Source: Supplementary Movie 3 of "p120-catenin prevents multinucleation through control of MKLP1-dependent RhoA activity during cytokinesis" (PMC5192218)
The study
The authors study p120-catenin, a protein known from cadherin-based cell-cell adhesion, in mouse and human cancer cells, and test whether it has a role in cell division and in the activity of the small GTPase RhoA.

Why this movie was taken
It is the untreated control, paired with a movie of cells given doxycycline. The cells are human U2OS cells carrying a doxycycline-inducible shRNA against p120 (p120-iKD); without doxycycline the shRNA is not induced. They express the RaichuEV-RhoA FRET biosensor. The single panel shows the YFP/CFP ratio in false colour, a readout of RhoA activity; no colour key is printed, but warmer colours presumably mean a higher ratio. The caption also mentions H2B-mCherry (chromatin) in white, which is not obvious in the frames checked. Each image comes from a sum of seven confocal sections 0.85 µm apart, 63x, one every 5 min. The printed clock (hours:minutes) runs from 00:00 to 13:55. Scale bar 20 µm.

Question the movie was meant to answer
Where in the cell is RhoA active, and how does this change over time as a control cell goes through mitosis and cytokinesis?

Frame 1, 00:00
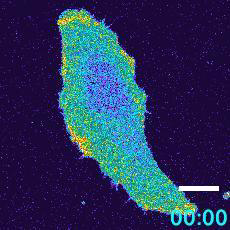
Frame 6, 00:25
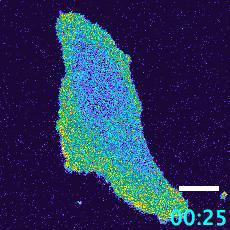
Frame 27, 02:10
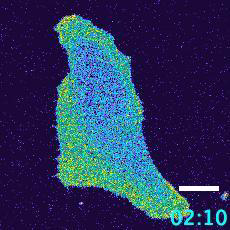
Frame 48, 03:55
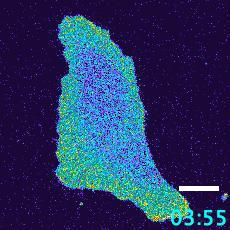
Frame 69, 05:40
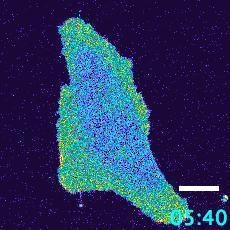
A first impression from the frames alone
One edge landmark persists through division, apparently held by a retraction-fibre node. The mother carries a small shoulder at this site from the first frame, with modest fluctuations. When the body withdraws at 06:05-06:20, a bright kink remains on the fibres at nearly the same place. The narrow-end daughter rebuilds a shoulder there by about 07:30 and still has one at 13:55. The mother's concave step on the lobed flank beside the narrow end, in contrast, became a smoother edge. This suggests that shape memory is stored at discrete anchors rather than in the whole outline. Fibre-guided respreading is known; persistence of a single landmark over almost 14 h is the part worth testing.

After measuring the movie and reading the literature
One cell-edge corner returns after division
In one dividing cell, a small corner on the edge held its place for six hours, was still marked by thin attached threads while the cell rounded up, and came back within about 1.5 micrometres in the daughter for the next six and a half hours, whereas none of ten other corners measured was so constant.

The decisive tests are missing: there is no adhesion label, no cut fibre, no view of the substrate and no second cell. What follows concerns one corner in one division.

A spread U2OS cell carries a corner on its right flank near the narrow upper end. After drift correction with three debris specks, averaged outlines place it at y 56-58, x 130-131 px in 7 of 7 mother blocks and at y 55-58, x 130-131 px in 8 of 8 daughter blocks. A second method gives medians of (57,131) and (56,131). At about 0.5 um per pixel the site is kept to about 1.5 um. While the cell is round, the retraction fibres bend at (60,130), 1.5-2 um away. The upper daughter reaches the bend by 07:00-07:15 and its edge stays there. The observation is real.

The simplest explanation is known biology. Retraction fibres are described as a memory of interphase shape along which daughters respread into the mother's footprint (PMC7614879), and integrin scaffolds anchoring such fibres become focal adhesions again when daughters arrive (PMC10920918). Here both the adhesion and its causal role are inferred. A substrate feature under the corner is not excluded.

Does memory sit at discrete anchors and not in the outline? The evidence is mixed. In favour, this corner returned in all 8 daughter blocks, the other 10 convex features in 0-4 of 8, and the notch that was lost had the weakest fibre signal. But the corner is also the sharpest feature and was chosen because it lasted, and the notch was still there in frames 88-97. Against the idea, fibre signal does not predict where the daughters match the mother in any of 5 blocks, the strongly fibred upper-left corner moved 11 px, and curvature of the rest of the outline is retained without the corner (r 0.40-0.72, chance 0.24-0.29). As a group, corners return clearly above chance in only one of eight blocks. A fibre anchor is therefore not sufficient for a fixed corner.

None of the 5 other movies tests this. The source paper does not discuss it in the passages read, but Fig. 4c shows this cell with the shoulder before and after division; Supplementary Fig. 3 does not help.

What is left as new is small: corners of one outline may differ in how exactly they return. It needs many cells, an integrin beta5 or paxillin label, and cutting of single nodes.

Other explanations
1) Substrate feature (scratch, matrix patch) holding any cell edge there: about 12%. For: the site hardly moves for 14 h, before and after division alike. Against: nothing visible there, but the ratio image would not show it. Not excluded. 2) General recovery of the footprint, the corner merely its sharpest point: overlaps with the best explanation. For: curvature retained without the corner. Against: 10 other convex features are less constant. 3) A new corner forming there by chance: about 5%. Against: 8 of 8 daughter blocks within 3 px; but the corner was picked after the fact from at least 11. 4) Drift, noise or display artefact: about 1%; three specks and two edge methods agree. 5) Notch lost through later motility of the upper daughter and not for want of fibres: plausible, since it was still present at frames 88-97.

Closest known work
PMC7614879 (opened), nearest: retraction fibres give a memory of interphase shape, daughters respread along them into the mother's footprint, and similarity falls when fibres are severed. Same: phenomenon and explanation. Differs: whole-footprint Jaccard similarity; in the passages read, no single landmark followed for hours. PMC10920918 (opened): integrin alphaVbeta5 scaffolds anchoring mitotic retraction fibres become paxillin-positive focal adhesions when daughters reach them. Same: site-by-site re-anchoring. Differs: labelled adhesions, not edge shape. PMC9106588, PMC4910015, PMC7521479: openings only, on adhesion loss at mitotic entry and on spindle orientation. Cramer and Mitchison 1993 (cited in PMC7614879) and Mali et al. were searched for and not found. Left as new: only that corners of one outline differ in how exactly they return.

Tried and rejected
Fibre signal as predictor of daughter-mother outline agreement: null in 5 of 5 daughter blocks; the same measure does find a relation within the mother (rho -0.40, frames 31-40), so it can detect one. Return of convex features as a group: 1-4 of 11 within 3 px per block against 0.6-1.1 by chance; p 0.00 in the last block, 0.05 in one, 0.09-0.58 in six. Even within the mother only 3 of 11 match (frames 31-42, p 0.09), so weak corners are poorly located by this test. Local arc distance did not single out the corner (21st-53rd percentile of the outline in daughters); only its tip position does. Curvature retention is not due to the corner alone. The lower right shoulder is not a second example: (107,143), then (119,149) before mitosis, (107,142) in the early daughter, (122,149) at the end. First debris track was contaminated by the scale bar and redone; the first corner tracker failed in some frames. Movie 4 overlay gave no test.

